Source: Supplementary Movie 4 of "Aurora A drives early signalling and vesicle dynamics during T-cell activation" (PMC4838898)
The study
The authors test whether the mitotic kinase Aurora A has a role in T-cell activation, including in the microtubules at the immunological synapse, the contact a T cell makes with a stimulating cell or surface.

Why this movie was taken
It follows growing microtubule ends in a human Jurkat T cell (CH7C17 line) treated with the Aurora A inhibitor MLN8237 and settled on glass coated with stimulatory anti-CD3/CD28 antibodies. EB3-GFP (green) marks growing microtubule plus ends. TIRF microscopy images only about 150 nm next to the glass, every 300 ms. Main panel: Imaris-detected tips (green solids) and their trajectories, coloured by time (violet early, red late); tracks for the whole recording are already drawn in the first frame. The inset appears to be the fluorescence recording. Clock 0:00 to 4:59 (min:s); scale bar 4 µm.

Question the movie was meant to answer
With Aurora A inhibited, how many growing microtubule tips appear near the stimulating surface, and where and how fast do they move?

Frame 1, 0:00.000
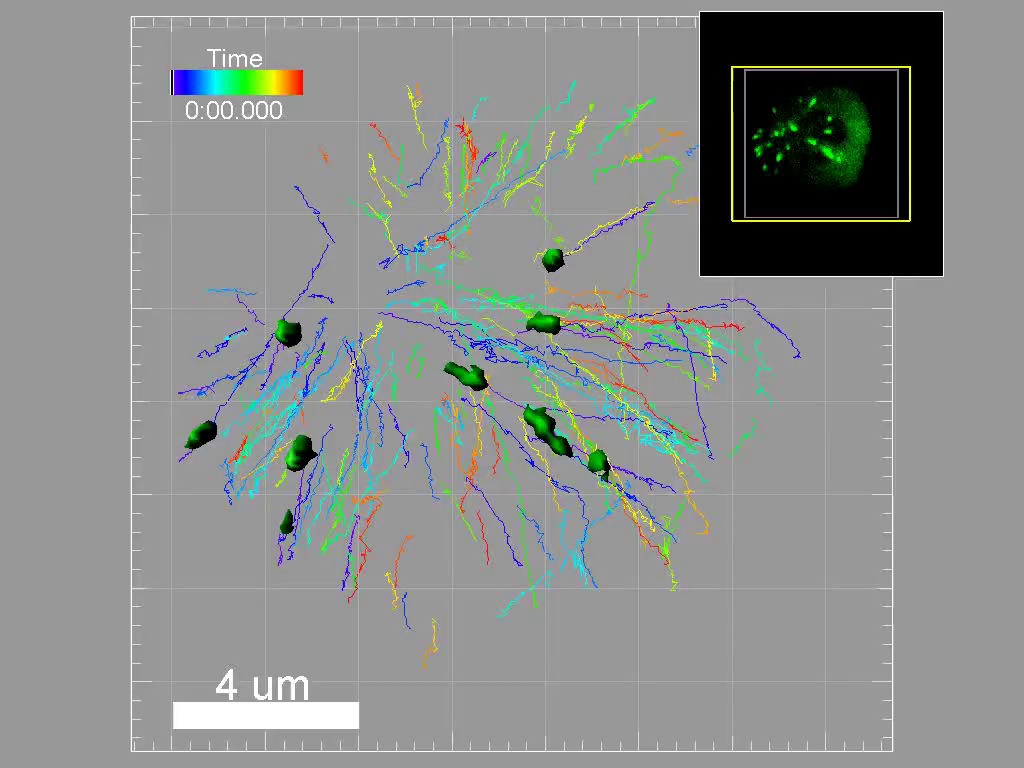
This Jurkat T cell is pressed against anti-CD3/CD28-coated glass, which stands in for an antigen-presenting cell and engages its receptors and CD28 co-receptors. In activated T cells, the centrosome typically moves toward the synapse and microtubules fan out beneath the membrane, serving as tracks for vesicles and signalling molecules. EB3 binds the freshly added, GTP-like tubulin at a growing plus end and comes off as that lattice ages, so each EB3-GFP comet marks a microtubule that is polymerising; paused or shrinking ones go unseen. Aurora A is best known for centrosome maturation and spindle assembly in mitosis. Here MLN8237 tests whether its activity also supports microtubule growth at the synapse, assuming this is the inhibited cell.

At the start, the cell still has growing plus ends within about 150 nm of the glass. Nine are detected, split between the two flanks, but the inset shows roughly twice as many comets, most of the undetected ones in the half away from a crescent of diffuse, probably unbound EB3-GFP. Nine is therefore an undercount. The tracks, which summarise the whole recording, radiate from a sparse central region, suggesting an organising centre, probably the centrosome, above it. Inhibition has therefore not abolished growth or radial order. Whether growth is rarer or slower requires the coming frames and the control.

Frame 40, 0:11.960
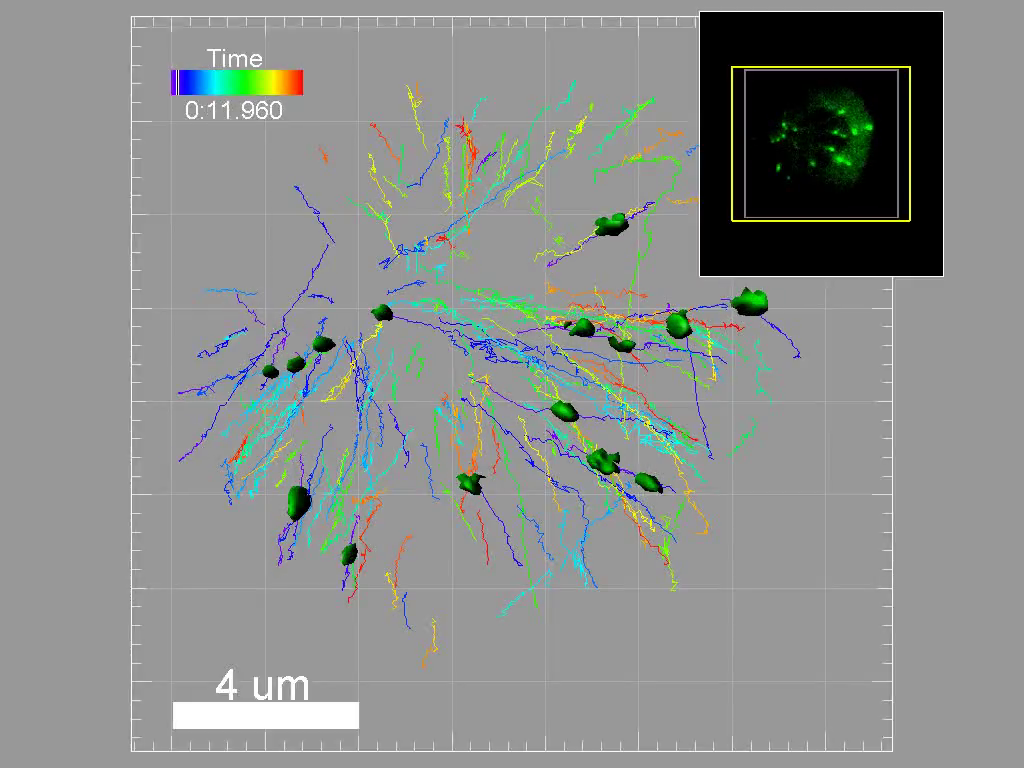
Microtubules are now visibly polymerising outward under the stimulated membrane. Followed individually, their EB3-marked ends move away from the sparse centre, which makes a central organising centre more convincing. One plus end covers roughly 2.3 µm in 12 s, about 0.2 µm/s, while several neighbours manage only about 0.1 µm/s, so growth rates differ within the same contact. One comet near the cell margin barely advances over the last few seconds, perhaps because cortical actin or the edge slows it.

The set of growing ends also turns over. Two comets reach one edge, linger and disappear, which could mean pausing, shrinkage or leaving the TIRF layer, while new comets appear near the centre, through fresh nucleation, rescue or descent into view. Others now reach into the half with diffuse EB3-GFP. Fifteen ends are detected instead of nine, but a similar number was already present by 4 s, so this is not a sustained rise. Polymerisation clearly continues, presumably despite Aurora A inhibition; any slowing needs the control.

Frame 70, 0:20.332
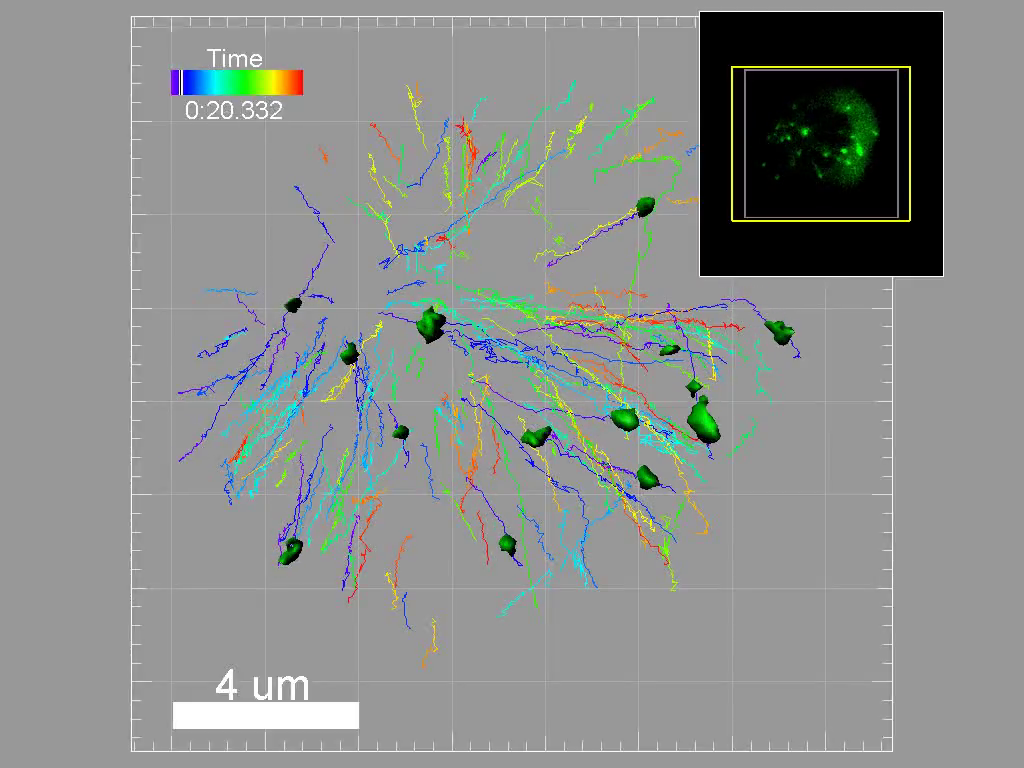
Growing microtubules are now following the boundary of the contact as well as pushing outward. In the half with diffuse EB3-GFP, one plus end runs about 2 µm in 8 s (roughly 0.25 µm/s) along the periphery, across the radial paths, and a more peripheral one curves the same way at about 0.1 µm/s. In other T cells, microtubules bend near the synapse periphery, where the actin ring and cortical dynein act, so cortical guidance is a plausible cause here. An end heading radially makes about 0.19 µm/s, so turning does not by itself slow growth.

Growing ends are also lost away from the edge. A cluster just beside the centre hardly advances, then disappears, which suggests catastrophe or departure from the TIRF layer. A fresh comet soon appears close by, and others start elsewhere. Losses and gains nearly balance, with 14 ends against 15, so turnover continues at a steady number, presumably with Aurora A inhibited.

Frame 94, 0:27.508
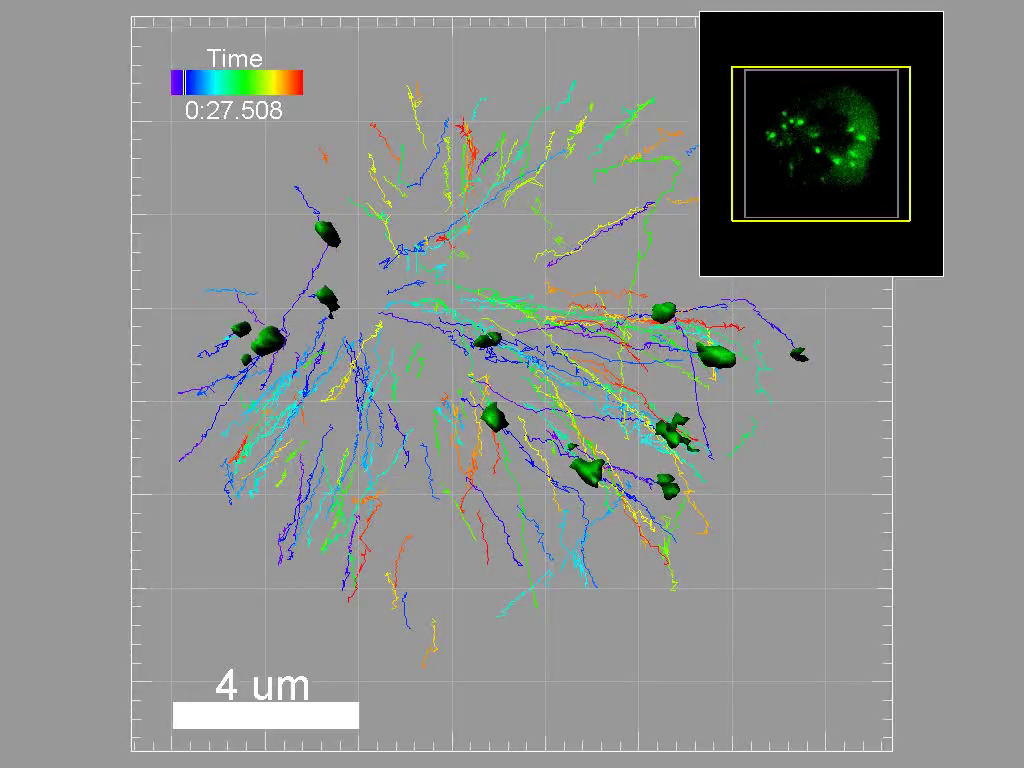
The growing ends are being redistributed under the synapse, with about 14 still detected. Since all microtubules in a sector share the same stimulated membrane, losing several there within seconds fits independent dynamic instability. In one sector, four ends stop being detected by 27 s: two near the margin, and two much nearer the centre after advancing only briefly, at about 0.1 µm/s. Reaching the edge is therefore not required to end growth; catastrophe, pausing or lifting out of the TIRF layer would all remove the EB3 signal.

Meanwhile, fresh ends appear near the centre and in the opposite sectors. Two that can be followed run outward at about 0.17 µm/s, as does the comet beside the centre, whereas one new end hardly advances in about 4 s. The fast boundary-following end covers another 0.75 µm, then vanishes; the more peripheral one stalls and dims, so cortical contact may guide ends without sustaining their growth. These modest speeds alone cannot show an Aurora A effect.

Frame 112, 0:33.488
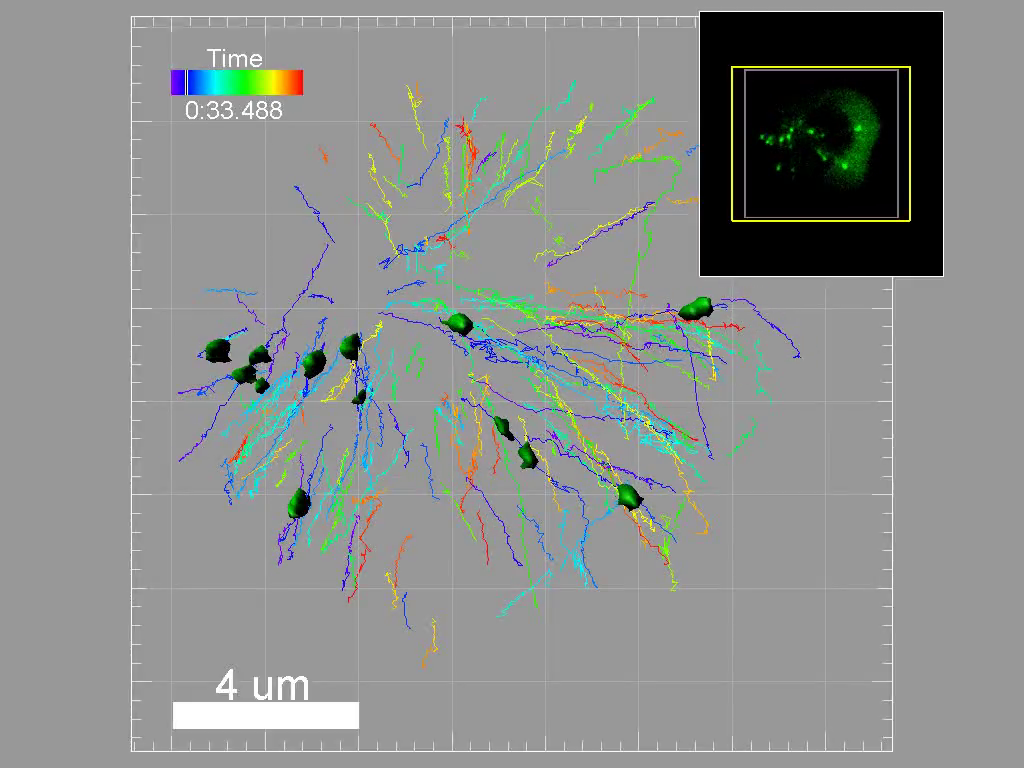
Growth under the synapse has shifted from one side of the contact to the other without a clear change in total, with 13 ends detected against about 14. In the half with diffuse EB3-GFP, the stalled boundary-following end vanishes first, then three other peripheral ends within about 3 s. In the opposite half, several ends appear near the centre and in a cluster toward the margin, so this half now holds about eight of the 13. Fresh outgrowth from a central organiser is likely for the inner ones; rescue or descent into the TIRF layer could produce either group.

Surviving ends mostly advance outward at about 0.12–0.18 µm/s, but three linger, two of them shrinking, and disappear well short of the margin. Their EB3 caps are probably lost as polymerisation stalls, although lifting away is possible. One elongated comet resolves into two along a shared path, perhaps successive microtubules following the same route.

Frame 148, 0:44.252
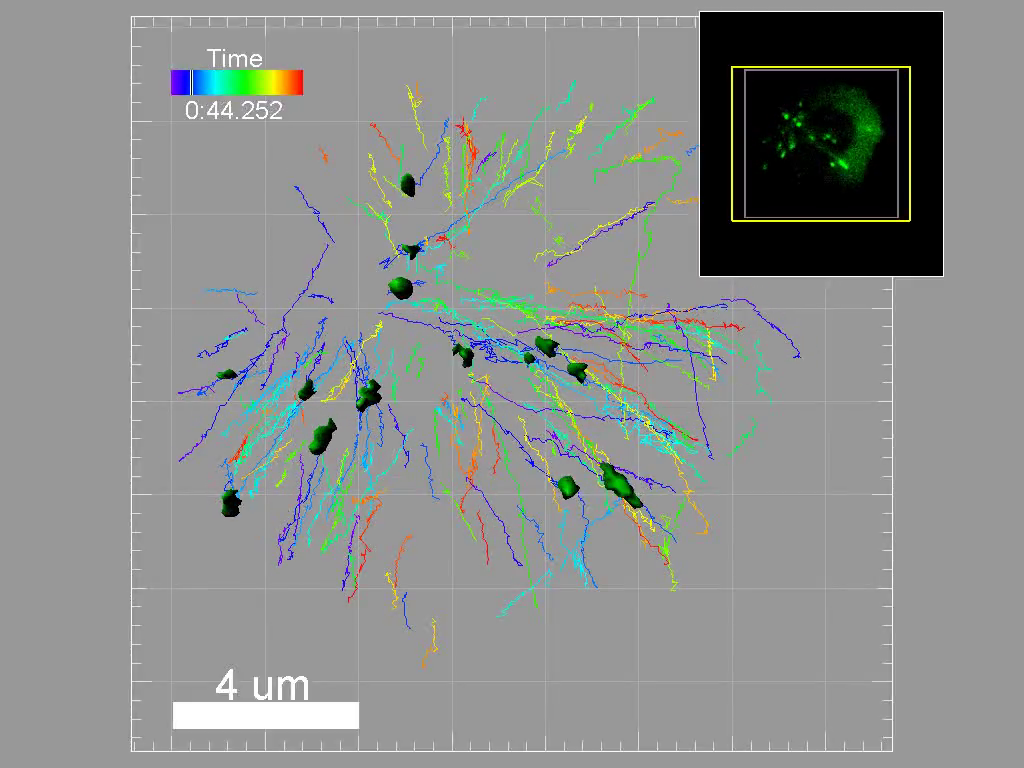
Microtubule growth is opening into a part of the synapse that had almost none, while the total stays at about 14 ends. Three ends now occupy the previously empty sector beyond the centre. One of them lingers beside the centre for about 6 s, as if outgrowth from the organiser is hesitant. On the side with diffuse EB3-GFP, two plus ends follow nearly the same route: a bright one advances at about 0.18 µm/s, while a dimmer one ahead of it keeps going at about 0.14 µm/s, dropping in and out of detection. They look like separate microtubules on a shared path. Elsewhere, a persistent end manages only 0.1 µm/s.

Ends are still lost at the margin: one runs out at about 0.2 µm/s, then shrinks and vanishes, and the last far-peripheral end on the diffuse side disappears. Another stays put there for about 8 s yet keeps its EB3, so polymerisation may continue against a barrier, with the microtubule buckling. It then elongates rearward, probably as a second end arrives.

Two ends drop out and reappear on the same paths, so some earlier losses may have been dips below detection rather than catastrophes.

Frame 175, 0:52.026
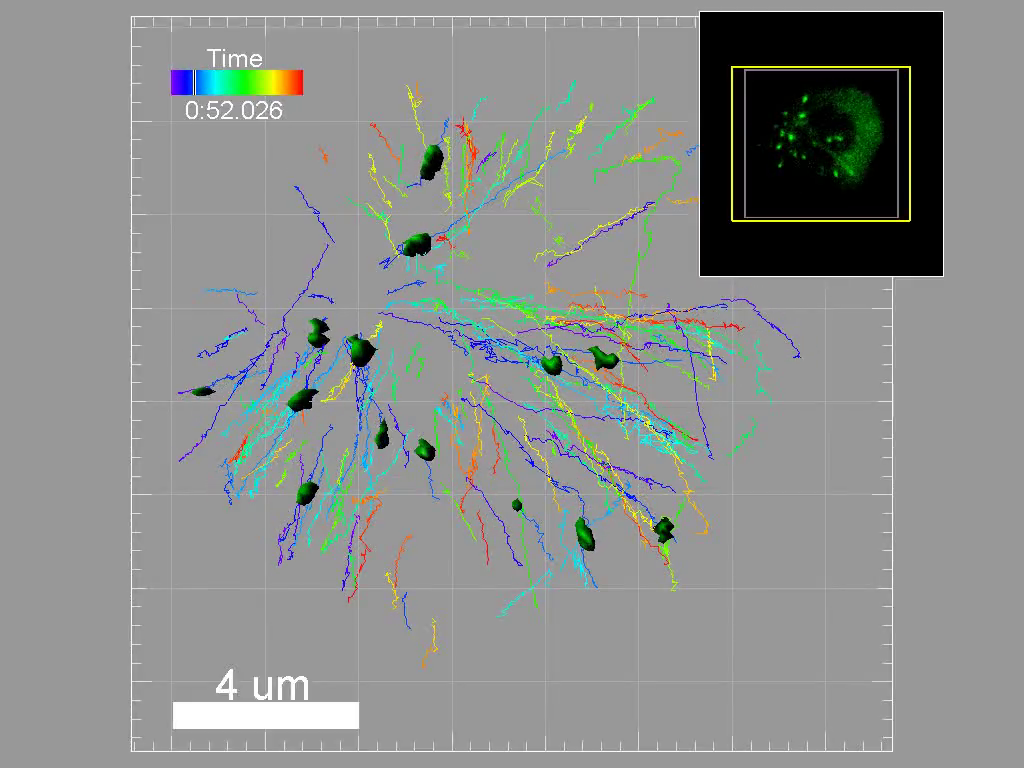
Short-lived growth keeps renewing the microtubule array under the synapse: 14 ends are detected again, but many are replacements. Beside the centre, one end barely moves, shrinks and is gone by 52 s. It may be a failed outgrowth, a microtubule tilting out of the TIRF layer, or EB3 held at the organiser. Its neighbour in the newly opened sector creeps about 0.4 µm outward until 49 s, then advances at roughly 0.13 µm/s, so growth there is hesitant.

On the opposite side of the centre, one end appears by 45 s and hardly advances, while another appears by 49 s and starts outward. Near the far margin, an end becomes detectable by 47 s, grows outward at about 0.17 µm/s and vanishes by 52 s. Starting so far from the organiser, it is probably a rescued microtubule or one descending toward the glass, rather than central nucleation. Established ends keep to about 0.13–0.16 µm/s, so nothing suggests progressive slowing.

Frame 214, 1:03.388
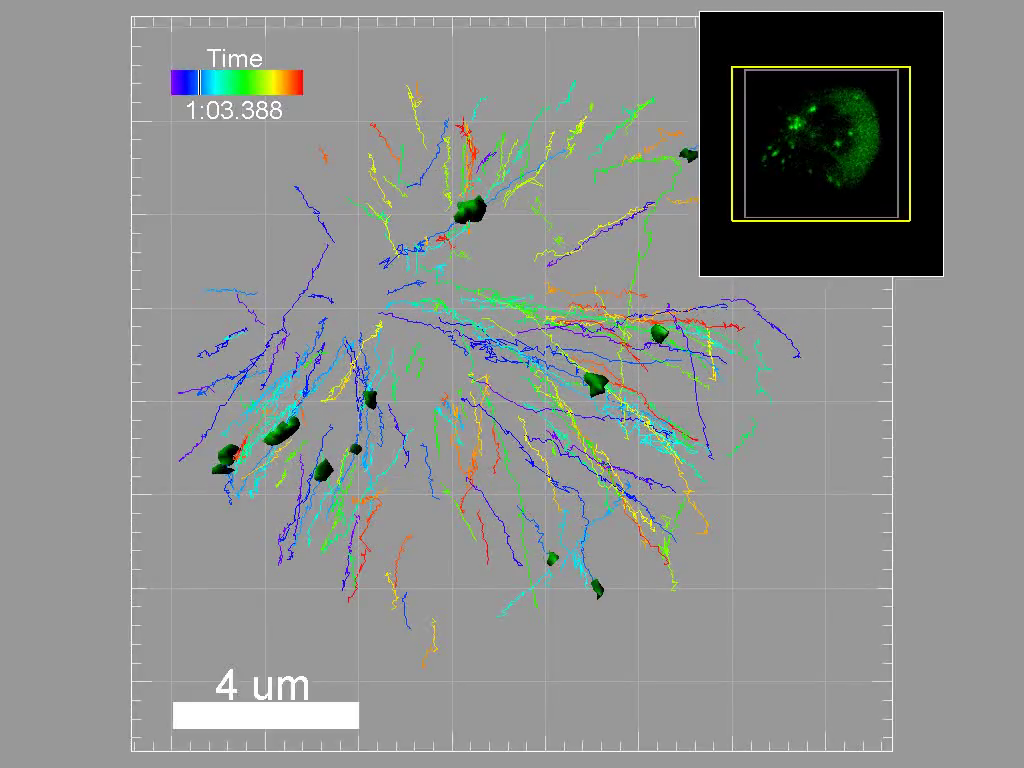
Growth beneath the synapse gathers at the centre while the outer array briefly thins. From about 0:55 a tight group of roughly half a dozen EB3 spots builds up in the sparse region from which the tracks radiate, and EB3 signal there more than doubles by 1:01. This could be a burst of young microtubules leaving the organiser, probably the centrosome, or the organiser settling closer to the glass so that its short plus ends enter the TIRF layer. Few of these spots are drawn as tips. Drawn ends fall from 14 to about six at 1:01.6 and return to about 11 within 2 s, so the dip reflects fewer bright outer comets, not a cell-wide pause in polymerisation.

Several ends grow in bouts. One beside the centre dims and almost stops from 54 to 58 s, then brightens and advances outward. Another, toward the diffuse side, halts for about 4 s and then regains EB3 signal, as expected if its growing cap is rebuilt. In the sector beyond the centre, the inner end speeds up from roughly 0.08 to 0.16 µm/s, while its outer neighbour vanishes near the margin.

Of the newly drawn outer ends, several first appear well away from the centre, favouring rescue or descent into the TIRF layer there. Whether this intermittency reflects Aurora A inhibition requires the control.

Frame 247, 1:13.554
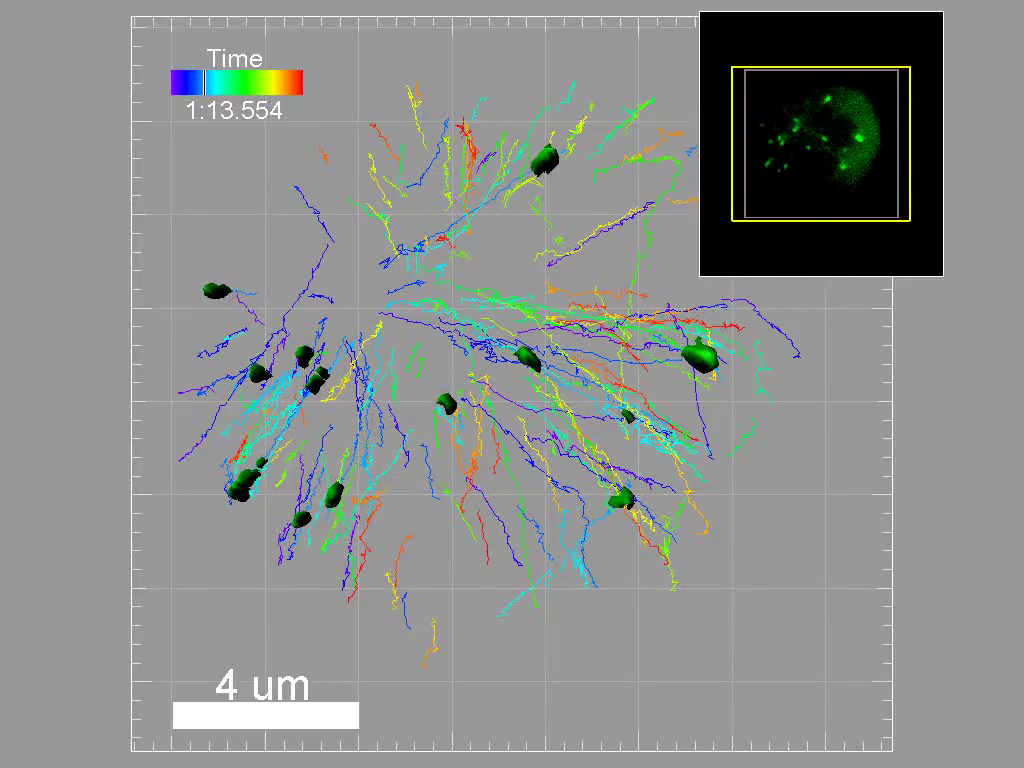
The array under the synapse refills to about 13 drawn ends while the EB3 group at the centre disperses. The central signal stays high until about 1:09, then falls by more than half by 1:13, and ends leave its surroundings over the same seconds. One emerges beside the centre by 1:05 and advances at about 0.15 µm/s, and two more are detected near it by 1:13. This sequence fits a burst of outgrowth from the organiser, although the organiser lifting slightly from the glass could also dim the centre. The earlier thinning was transient, with another shallow dip to nine or ten around 1:09–1:11.

New growth also starts far out: one end appears well away from the centre in a previously empty sector and creeps outward at 0.09 µm/s, probably after rescue or descent toward the glass.

Two ends drop out and reappear farther along their paths, at positions matching their steady pace of about 0.1 µm/s. If these are the same microtubules, they kept polymerising while undetected, so some apparent turnover reflects missed EB3 signal rather than catastrophe. True losses are likelier at the margin, where three ends disappear.

The inner end beyond the centre now reaches 0.2 µm/s, so, presumably with Aurora A inhibited, growth can still accelerate.

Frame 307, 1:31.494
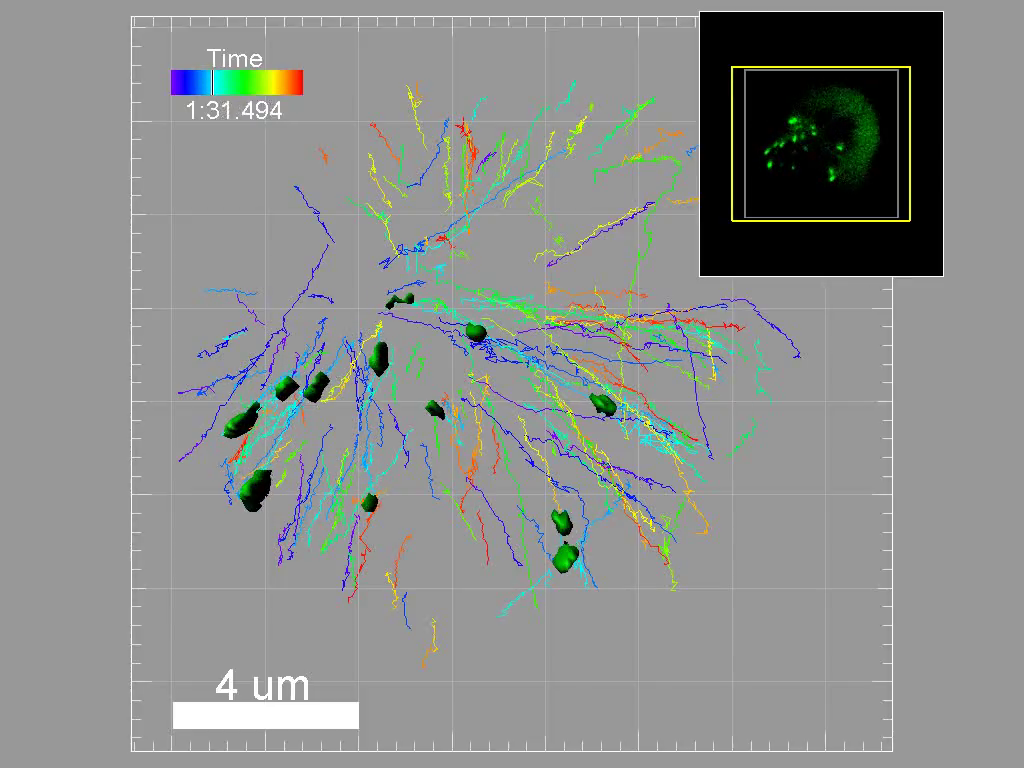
The growing array thins again, then rebuilds largely from near its centre. Detected ends fall from about 13 to seven at 1:22 and five at 1:25, some possibly merged, then recover to about 12. Bright comets in the inset fall in parallel, so this thinning is real. The half with diffuse EB3-GFP briefly has none drawn. Three outer ends there disappear, as does the last end in the sector beyond the centre. The diffuse signal fades somewhat but persists, so the contact probably did not simply leave the TIRF layer.

During recovery, EB3 gathers at the centre again, the signal there roughly doubling or more from 1:20 to 1:30, and ends appear around it from 1:22 onward, consistent with fresh outgrowth from the organiser. One advances steadily at about 0.13 µm/s; another reaches about 0.15 µm/s. An elongated comet again resolves into two on a shared path.

One peripheral end turns along the margin, nearly stops, goes undetected at 1:25 and reappears at about the same place, then resumes at roughly 0.15 µm/s. If this is the same microtubule, it paused and regained its cap. So, presumably with Aurora A inhibited, growth can restart; whether such dips are unusual needs the control.

